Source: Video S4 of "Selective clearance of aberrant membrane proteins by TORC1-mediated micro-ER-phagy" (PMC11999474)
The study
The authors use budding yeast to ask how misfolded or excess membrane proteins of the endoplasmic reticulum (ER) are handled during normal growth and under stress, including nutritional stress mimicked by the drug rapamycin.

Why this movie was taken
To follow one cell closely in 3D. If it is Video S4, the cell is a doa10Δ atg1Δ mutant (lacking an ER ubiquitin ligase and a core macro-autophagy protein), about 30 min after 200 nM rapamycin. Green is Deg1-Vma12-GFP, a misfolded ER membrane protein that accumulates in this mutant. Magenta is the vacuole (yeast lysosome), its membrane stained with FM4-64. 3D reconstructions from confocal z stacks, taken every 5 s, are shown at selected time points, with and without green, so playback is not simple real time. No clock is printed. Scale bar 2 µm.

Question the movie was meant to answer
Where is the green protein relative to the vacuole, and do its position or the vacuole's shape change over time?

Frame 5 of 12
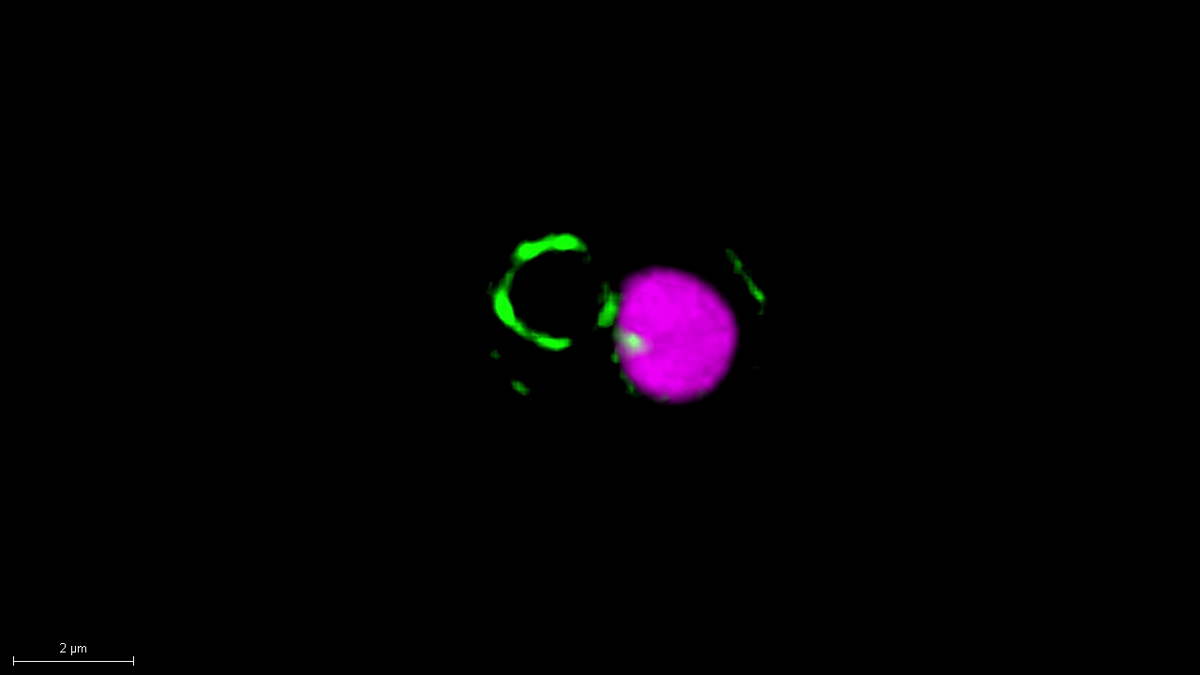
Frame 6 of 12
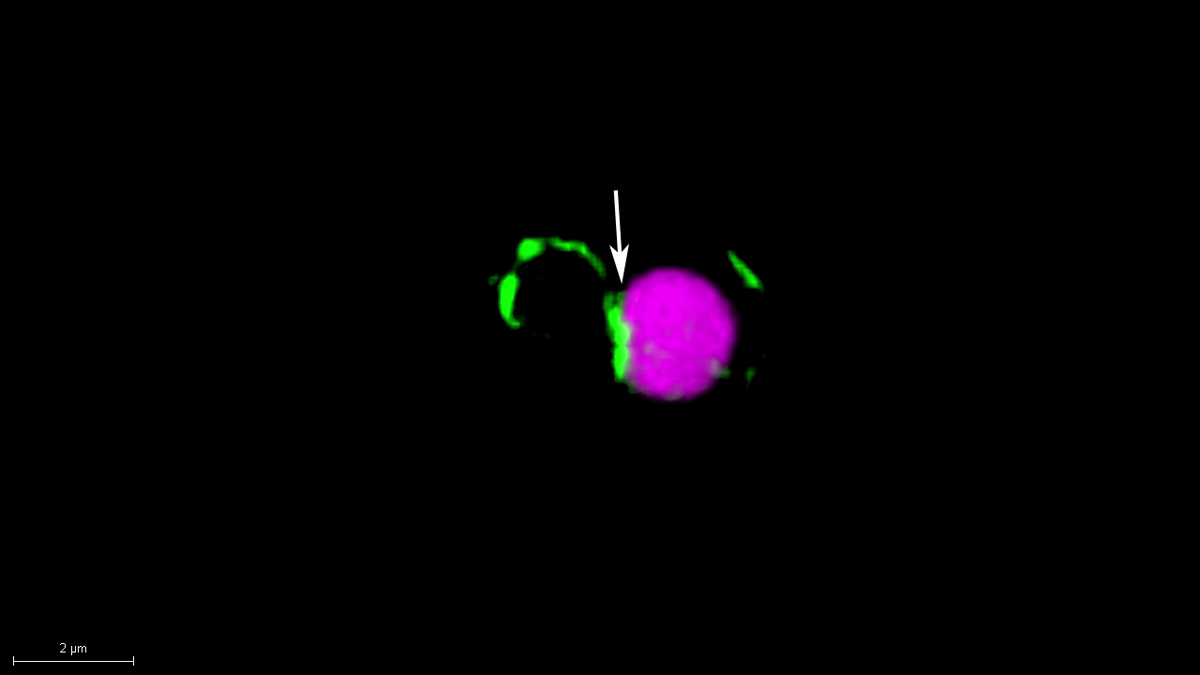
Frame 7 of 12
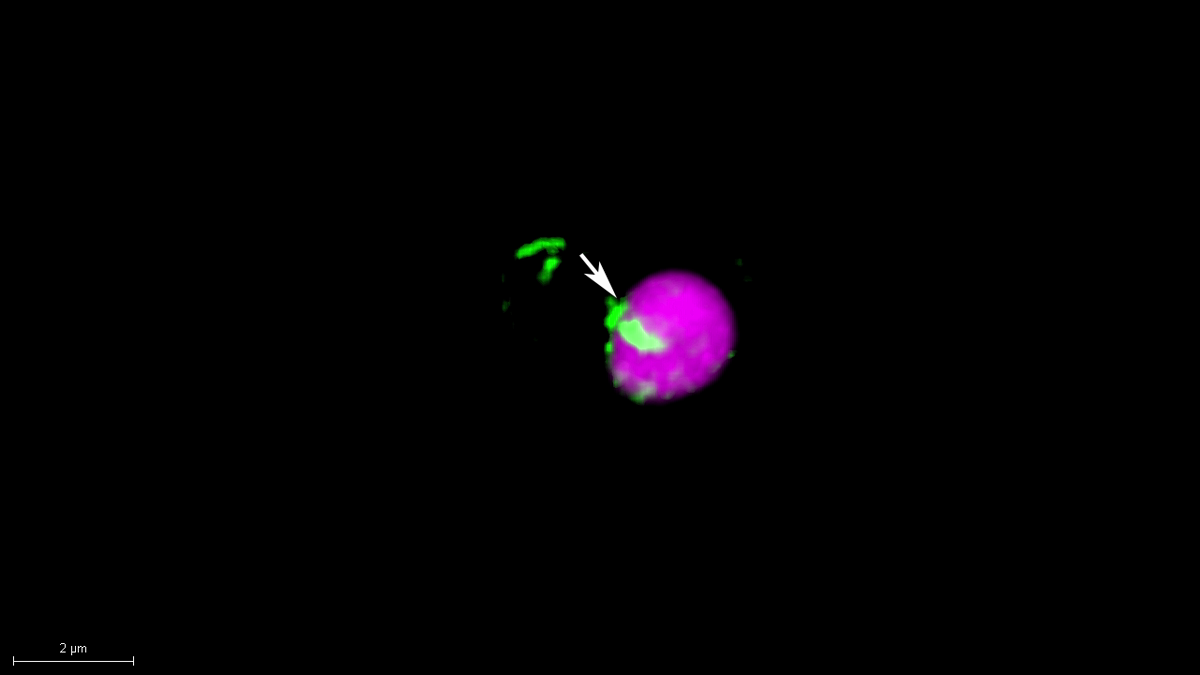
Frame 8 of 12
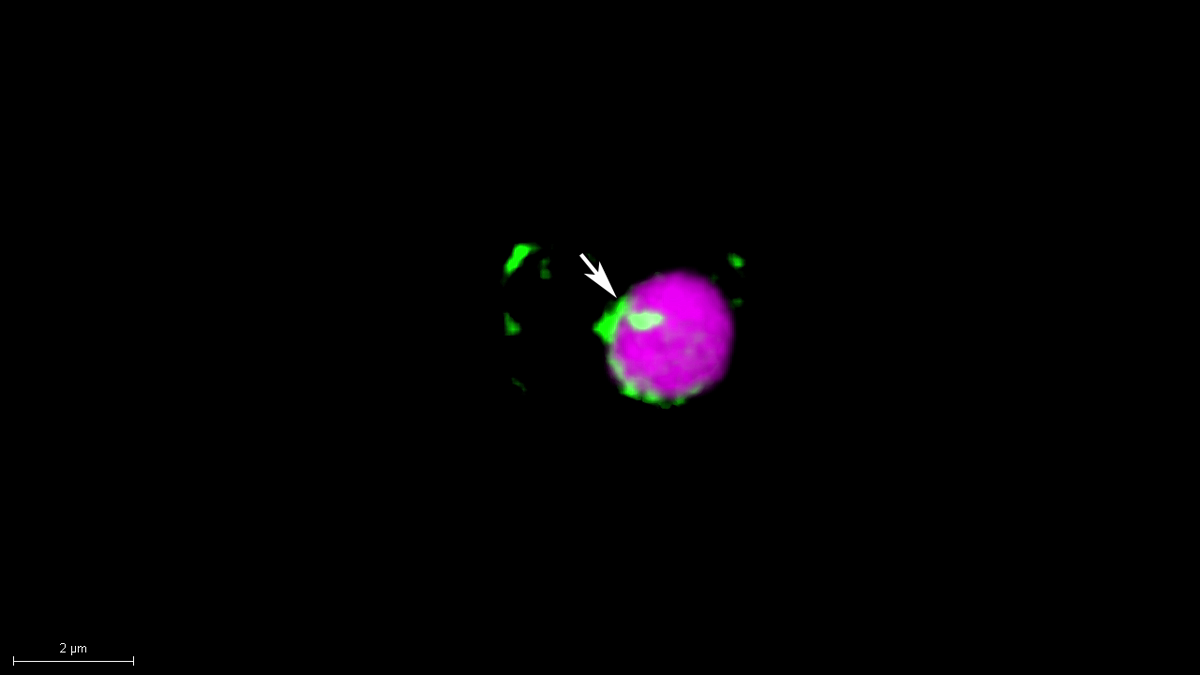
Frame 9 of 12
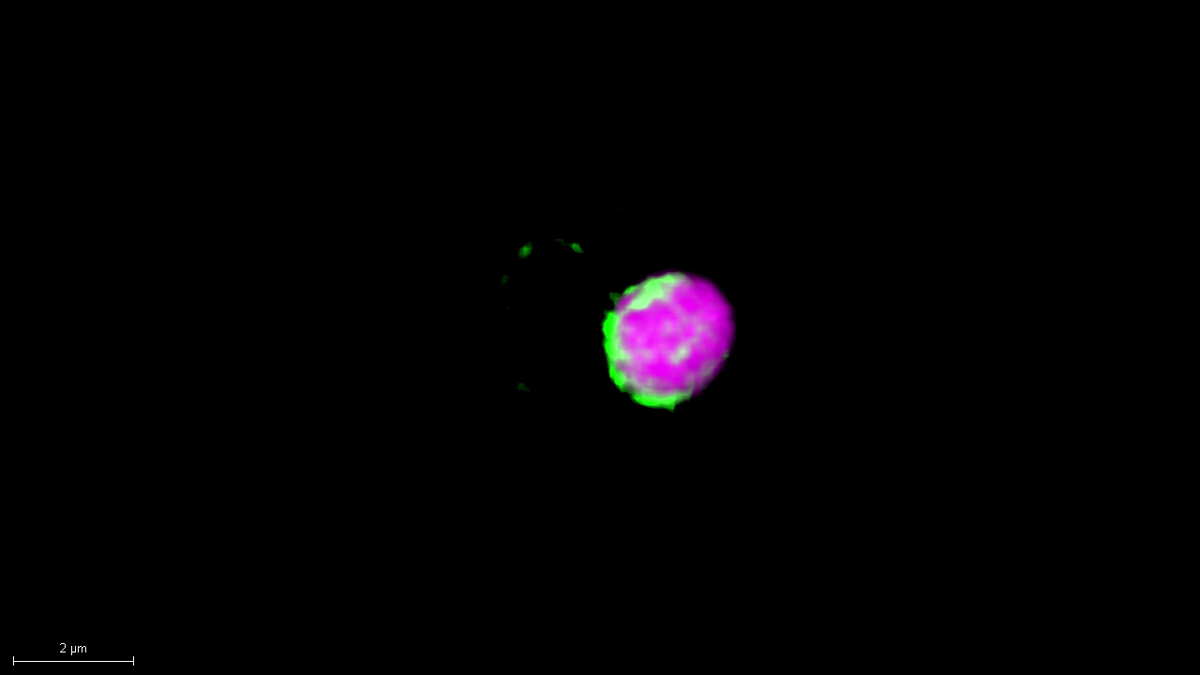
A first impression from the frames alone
The ER piece over the vacuole is shown strongly where flat nuclear-envelope caps are not, so it may be folded, stacked or concentrated ER. Seen: the nuclear envelope appears as a hollow ring from frame 2, with almost no signal across its interior, so its top and bottom membranes fall below display. In frames 7-8 the tongue and then the oval over the vacuole are near saturation, while the envelope itself is fading. Inference: a single flat ER sheet lying over the vacuole should be about as dim as the missing envelope caps. The piece may therefore be several membrane layers, an edge-on fold, or a patch rich in Deg1-Vma12-GFP. A fold or stack is what micro-ER-phagy would need as cargo, and ER whorls are reported to enter the vacuole without the core autophagy machinery (PMC4163648). This does not show that the piece is inside, and added vacuole background or uneven depth sampling could exaggerate its brightness.

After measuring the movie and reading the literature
Bright ER tongue is published; folding remains unproven
In one yeast cell, the bright green tongue over the vacuole is real and is the paper's own example of ER entering the vacuole, but in a less saturated view of the same cell it is about as bright as edge-on ER, so its brightness does not show folding or stacking.

First, what could not be tested: layer number, tilt and GFP per membrane area need raw z stacks or electron microscopy. The test that could be run, brightness below saturation, went against the tongue being exceptional. Everything here concerns one event in one cell.

The question is whether the bright ER piece over the vacuole must be folded, stacked or rich in cargo, because the flat top and bottom of the nuclear envelope are not displayed.

The movie is not Video S4. Frames 6-8 are those of Fig 4D and Fig S3C, so it is Video S11: a doa10-delete atg1-delete cell 30 min after rapamycin, imaged every 3.7 s, with CMAC filling the vacuole lumen.

The tongue is real. No bright patch lies within the vacuole outline in frames 1-4. A spot appears in frame 5, and patches of 869 and 553 px in frames 7 and 8, with 63% and 58% of pixels at the display ceiling. Surrounding green is only 9-16, so vacuole background cannot explain it.

Video S12 shows the same time points with less saturation. There the tongue matches the brightest envelope arc in frame 7 (123 v 118) and is dimmer in frame 8 (91, a check, against up to 134). The main movie clips it.

The other half of the argument is only partly right. The envelope interior is mostly dark (median 0), but a bar inside the ring in frame 7 reaches 83, about 70% of the arc. Envelope sectors in that frame range from 8 to 116. The missing caps are a poor one-layer standard.

Geometry could account for the contrast. In a simulated projection, one face-on layer reaches 0.38-0.45 of rim brightness, but a steep membrane 0.84-0.96. The frame 6 rim strip becoming the frame 7 tongue fits a bending sheet (inference). If the tongue were face-on, about two layers or doubled cargo would be needed. Against a plain single layer, the rim strip is 1.2-1.5 times the envelope, so enrichment or two apposed membranes stays possible.

Whether the piece is inside is unsettled. CMAC beneath it, with green removed, is low in frame 7 but not robustly in frame 8. Rotation would also suit a near-surface piece. The published CMAC-only panels do show dark patches.

No similar tongue was seen in sampled frames of three other green cells, only one of which shows entry.

The paper already presents this event as GFP entering through an invagination. In the passages read it does not assess folding. Multilamellar whorls entering yeast vacuoles are known under ER stress (PMC4163648). The event is published; the folding claim is undecided.

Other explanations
1. Folded, stacked or doubled ER, roughly face-on (about 0.20). For: by simulation a face-on layer should be about 0.4 of the rim and two layers 0.76-0.89; the tongue is about 1.0 in frame 7 and about 0.7 in frame 8. Against: needs the tongue to be face-on, which is not shown; no layers can be resolved; seen in one event.

2. Local enrichment in Deg1-Vma12-GFP, or two ER membranes side by side at the contact (about 0.20). For: the frame 6 rim strip is 1.2-1.5 times the envelope. Against: envelope brightness varies more than tenfold within a frame, and the strip is in a different optical setting.

3. Added vacuole background or bleed-through makes the tongue bright (less than 0.05). Against: green beside it is only 9-16 of 255 in frames 7-8, about 1 or less across the vacuole in S12, and the tongue stands alone in the GFP-only panel of Fig 4D. This does not exclude its contribution to the late grainy green of frames 9-12.

4. Caps missing because the display threshold or uneven slices hide them (likely contributor, not exclusive). For: in the S3-like cell, with another rendering, the envelope face is green. Against full cropping: a bar is visible inside the ring.

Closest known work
PMC11999474 (source, opened by passages): same cell and frames, same event, called entry by invagination. It does not ask about layers or density.

PMC4163648 (nearest other paper, opened by passages): electron microscopy of yeast under ER stress (DTT) shows multilamellar ER whorls in vacuolar invaginations, some still joined to peripheral ER, and uptake without core autophagy machinery. Same: ER entering the vacuole by invagination without core Atgs, possibly multilayered. Differs: ER stress rather than rapamycin, large round whorls from peripheral ER rather than a 0.5 um tongue beside the nucleus, fixed images.

What is left as new: only the untested possibility that the rapamycin cargo is layered or enriched.

PMC6838186 (not opened, abstract only): mammalian ESCRT-III-driven piecemeal micro-ER-phagy. PMC3386919 and PMC7352367 (not opened): yeast nucleophagy, including at the nucleus-vacuole junction; ER folding not checked there.

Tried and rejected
Automatic circle fit of the envelope in the main movie failed (centre misplaced, radius 13-19 px); those numbers are discarded and S12 with a fixed centre is used instead. S12 sector values where the moving clip plane crosses the envelope (e.g. frame 961) are not used.

Loss of magenta at the tongue in the merged main movie (159 v 203) was rejected as proof of lumen exclusion: overlaying green alone lowers magenta from 70 to 54 in S12.

Tongue area and brightness in rotated S12 views (G p95 112 falling to about 83, and as low as about 56 mid-rotation) depend on the eroded vacuole mask and are reported but not relied on. Depth from rotation is too weak to place the tongue inside or outside.

The other movies were judged by eye from sampled frames, not measured.

